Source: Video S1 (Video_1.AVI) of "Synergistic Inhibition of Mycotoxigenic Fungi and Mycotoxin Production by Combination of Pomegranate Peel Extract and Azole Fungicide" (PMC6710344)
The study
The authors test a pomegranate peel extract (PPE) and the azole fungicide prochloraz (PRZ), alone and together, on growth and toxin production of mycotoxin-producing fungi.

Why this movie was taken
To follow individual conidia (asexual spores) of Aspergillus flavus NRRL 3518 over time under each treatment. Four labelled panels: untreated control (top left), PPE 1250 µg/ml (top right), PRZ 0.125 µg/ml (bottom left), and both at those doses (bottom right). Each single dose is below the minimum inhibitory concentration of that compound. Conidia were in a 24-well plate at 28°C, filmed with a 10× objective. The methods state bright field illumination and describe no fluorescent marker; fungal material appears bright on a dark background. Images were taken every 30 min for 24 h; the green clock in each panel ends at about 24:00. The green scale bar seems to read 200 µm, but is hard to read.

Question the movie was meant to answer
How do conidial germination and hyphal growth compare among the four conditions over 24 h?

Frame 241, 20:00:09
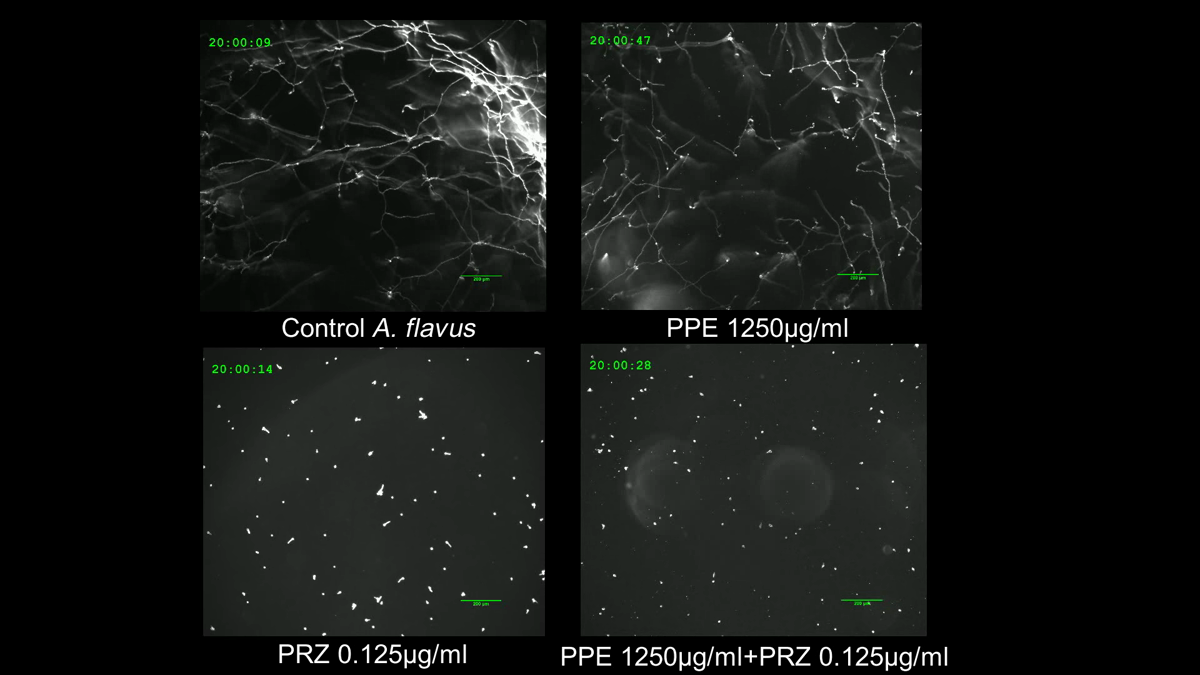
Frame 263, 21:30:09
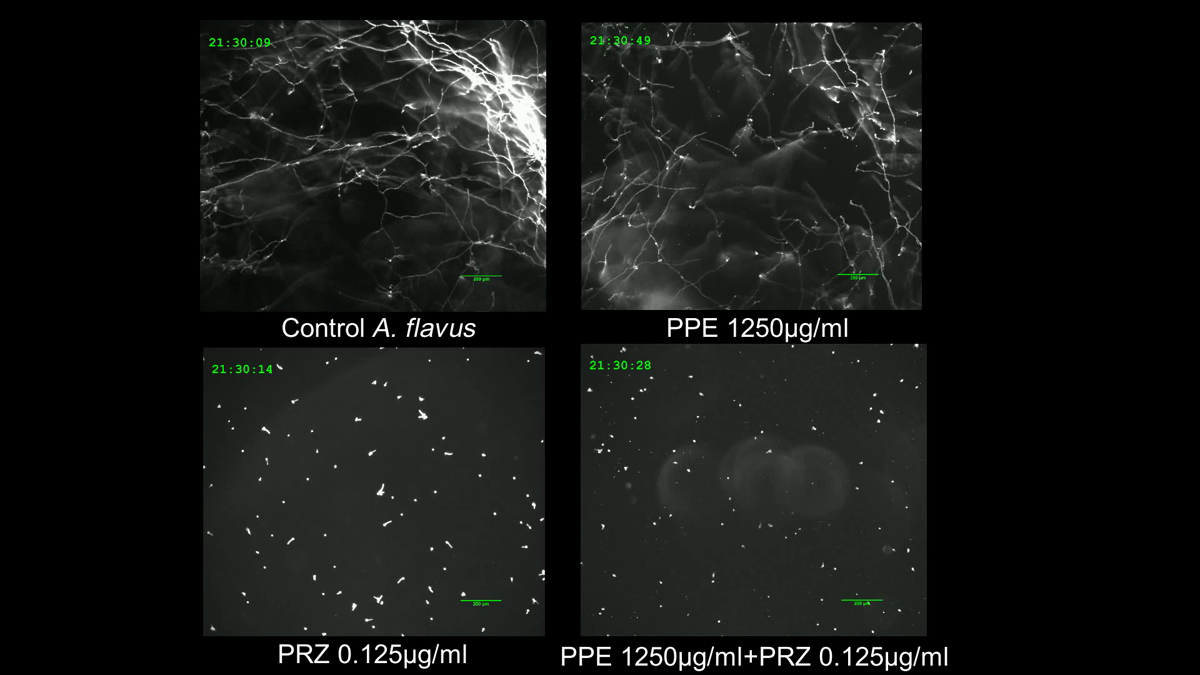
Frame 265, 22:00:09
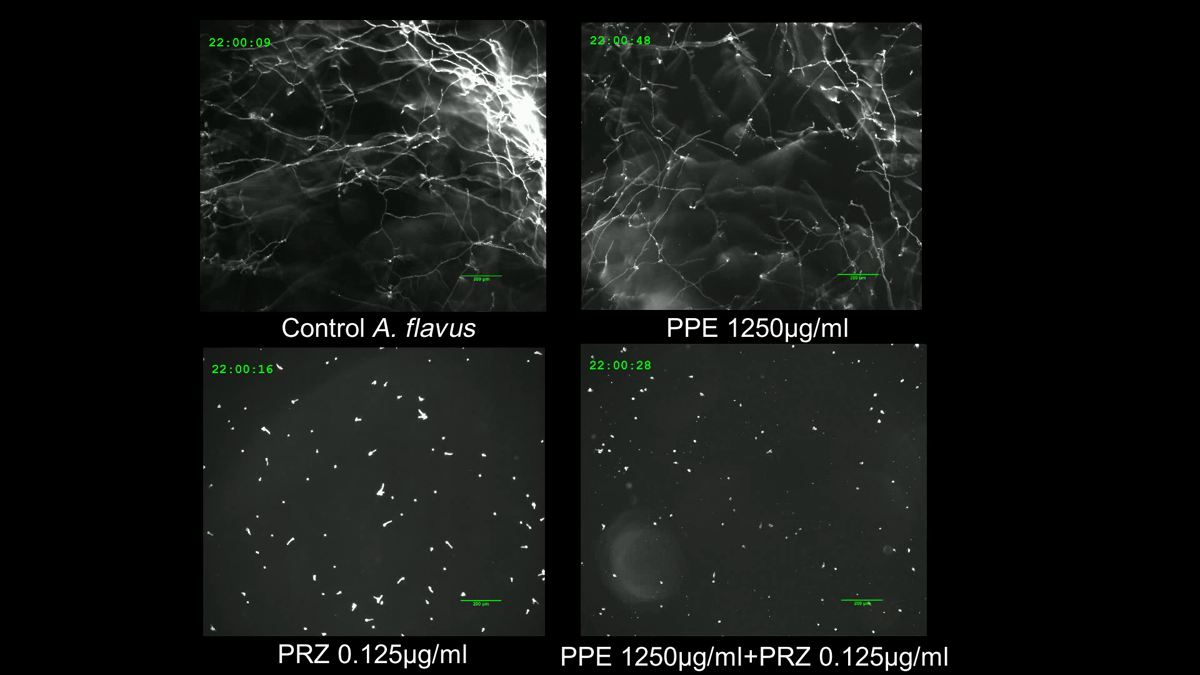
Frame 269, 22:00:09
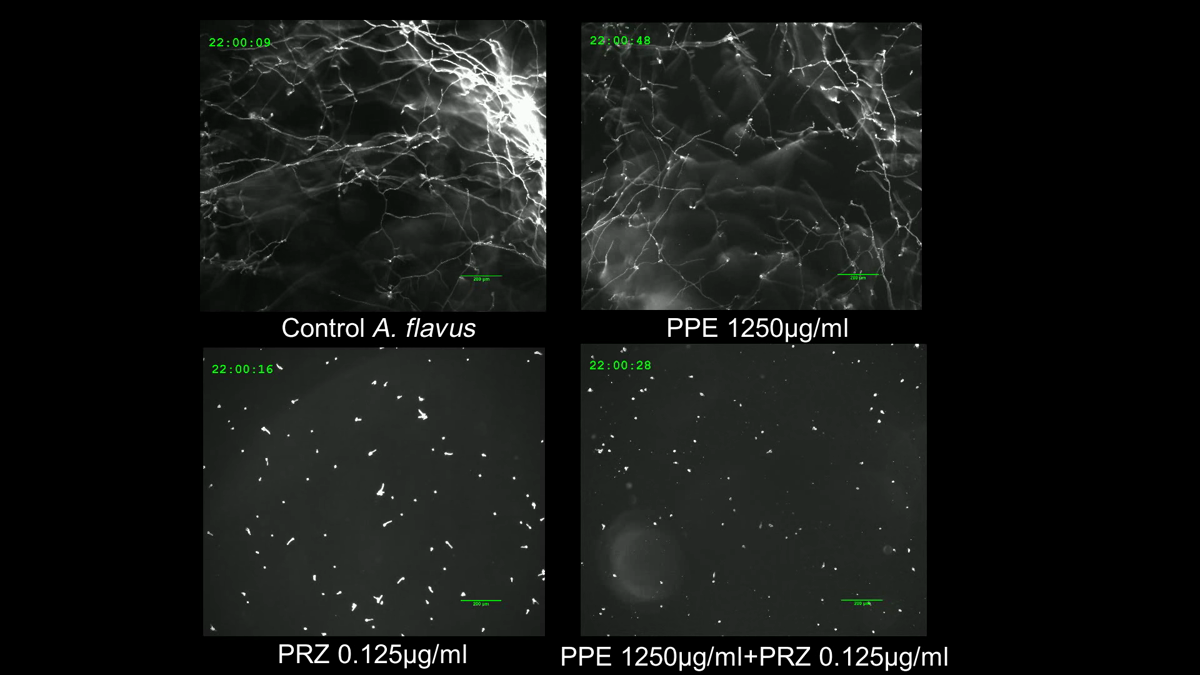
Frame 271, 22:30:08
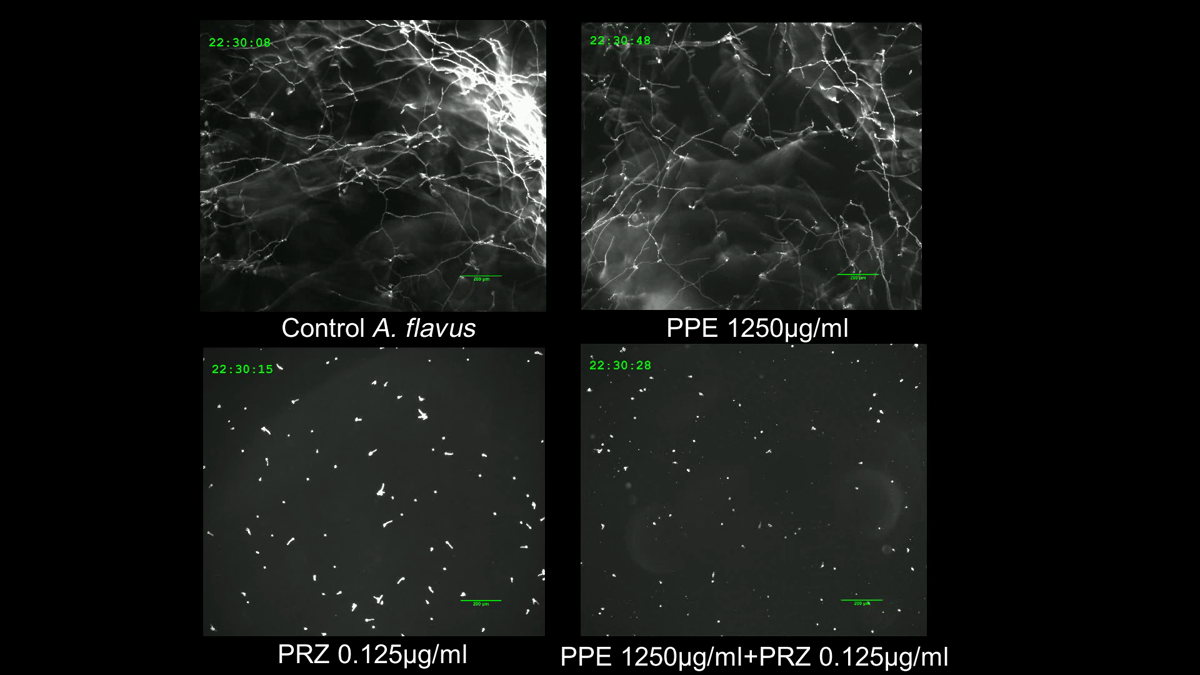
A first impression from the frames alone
Stalks with swollen, rounded ends form in a liquid-grown control mycelium within a day. Seen: from about 20:00 short, thick side processes end in bright rounded knobs that brighten and broaden in place while the stalk hardly lengthens; by 23:00-24:00 they are common. Known: an Aspergillus conidiophore starts as a stalk whose tip switches from polar growth to even swelling into a vesicle, and submerged growth normally represses this in a relative (notes, A. nidulans). Inference: A. flavus may be starting spore formation in a shallow well, perhaps where hyphae sense air or local starvation. Swollen vegetative tips, or tips bending toward the focal plane, remain possible.

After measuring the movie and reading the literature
Untreated mould starts spore stalks in liquid
In one untreated well, at 20 sites judged on disguised crops, tips of Aspergillus flavus side branches swelled into round heads between about 20 and 24 hours, looking like young spore-bearing stalks; no spores could be seen, so that identity is inferred.

What cannot be tested comes first. No phialide or spore is resolved at about 5 µm per pixel, there is no z-stack or reporter, the film stops at 24 h and one control well is shown. Whether the structures are conidiophores is therefore inference.

The first reader's observation itself holds. In the untreated A. flavus well, short side branches grow out, stop and swell at the tip. I showed myself 53 detector sites from the control and extract wells, shuffled, rotated and unlabelled. I scored 20 of 30 control sites and 2 of 23 extract sites as round heads growing in place. The disguise was imperfect, because I had seen many of them before. Two of the 20 control heads are detectable by 19:30-20:00, 9 by 21:30 and all by 23:30.

Fourteen tracked knobs brightened from a median of 46 to 196 grey levels while settling in position. Median width rose only from 12.3 to 14.0 µm. Three unclipped knobs widened clearly, for example 7.8 to 14.5 µm, but one did not, and others were noisy or clipped. Four of six old bright spots changed by less than 2 µm; one widened strongly. Automatic counts alone separate the wells poorly.

The best reading, at about 75%, is young conidiophores at the vesicle stage: stalk, arrest, round swelling is the normal order (PMC3764054). Swollen vegetative tips are the main rival. Conidia stay in place early (41 of 42 matched) and the knobs are sharp in the same images as old spots, so they probably lie on the well floor under liquid, but depth is not stated. Air, oxygen, starvation or age as trigger is untested.

The difference from the extract well needs no special effect. The paper's Figure 3 puts germination at about 6 h in control and 10 h with this dose. At about 14 h after germination, the control (20 h) has 2 heads and the extract well (24 h) has 2. Delay suffices.

The paper prints the knobs in Figure 1 without comment; the text passages, Figures 3 and 4 and the supplement do not report them. The nearest work, PMC11766932, saw heads in a static A. flavus well culture at 48 h and 42°C. An A. flavus nsdD mutant makes them in shaken liquid by 28 h, and A. fumigatus conidiates submerged. What remains new is a live sequence in an untreated wild strain at 28°C, starting at about 20 h: a new case of a known kind, of modest interest, and easily tested with a longer film at higher power.

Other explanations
1. Swollen vegetative tips or other swollen cells: about 17%. For: no phialides. Against: short new side stalks swell while long hyphae in the same field stay narrow.
2. Tips turning end-on or entering focus, for the set: about 4%. For: single plane, 30 min steps, one old spot also widens. Against: stalk and head are both sharp side-on for 2-4 h.
3. Gain, clipping or blooming, for the set: about 2%. For: background rises 8 to 15 and several knobs clip. Against: three unclipped knobs widen while 4 of 6 old spots change <2 µm.
4. Crossings and old conidia, for the set: about 2%; they explain most PPE hits. Heads are not significantly nearer starting conidia than random hyphal points (11.4 v 13.0 px, p = 0.35, 9 hits).
For the PPE difference: developmental delay, about 85%. The paper gives germination at about 6 h in control and 10 h in PPE 1250. At equal age after germination (about 14 h), the control at 20 h shows 2 heads and PPE at 24 h shows 2. A specific effect of PPE on this step is not supported.

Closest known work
Nearest: PMC11766932 (opened): an A. flavus isolate in RPMI in polystyrene wells formed conidial heads and conidia at 48 h at 42°C, placed by the authors in the surface layer; none described at 24 h. Same: wild isolate, static liquid. Differs: later, hotter, SEM of fixed samples. Left as new: a live sequence of probable heads starting at about 20 h at 28°C.
PMC4929475 (opened): A. flavus nsdD mutant, many conidiophores at 28 h in shaken liquid; A. nidulans hardly conidiates submerged. Differs: mutant, shaken; wild-type comparison picture not seen.
PMC3764054 (opened): A. fumigatus AF293 conidiates submerged; some strains make stalks and vesicles inside agar given oxygen but need air for conidia; its A. oryzae strain (section Flavi) made none in gel.
PMC9497164 (opened): review; A. flavus nsdD and sfgA mutants make asexual structures in liquid.
Abstract only: PMC4758643 (A. fumigatus racA, arrest at the vesicle stage), PMC9224668 (sfgA).

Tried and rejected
Extract blocks this step: my first reading kept it open on the grounds of no PPE knobs; the disguised scoring found 2 in PPE and age matching gives 2 v 2, so it is dropped. Blob counts alone: rejected (36 v 25; 9 v 5). Clustering at starting conidia: no support. Gain and clipping alone: not enough. PPE scale bar of 16 px: script failure, not used. Stalk widths: contaminated by neighbours, not used. Ridge area (18.3% PPE v 13.3% control at 24 h): rough only, display settings differ.

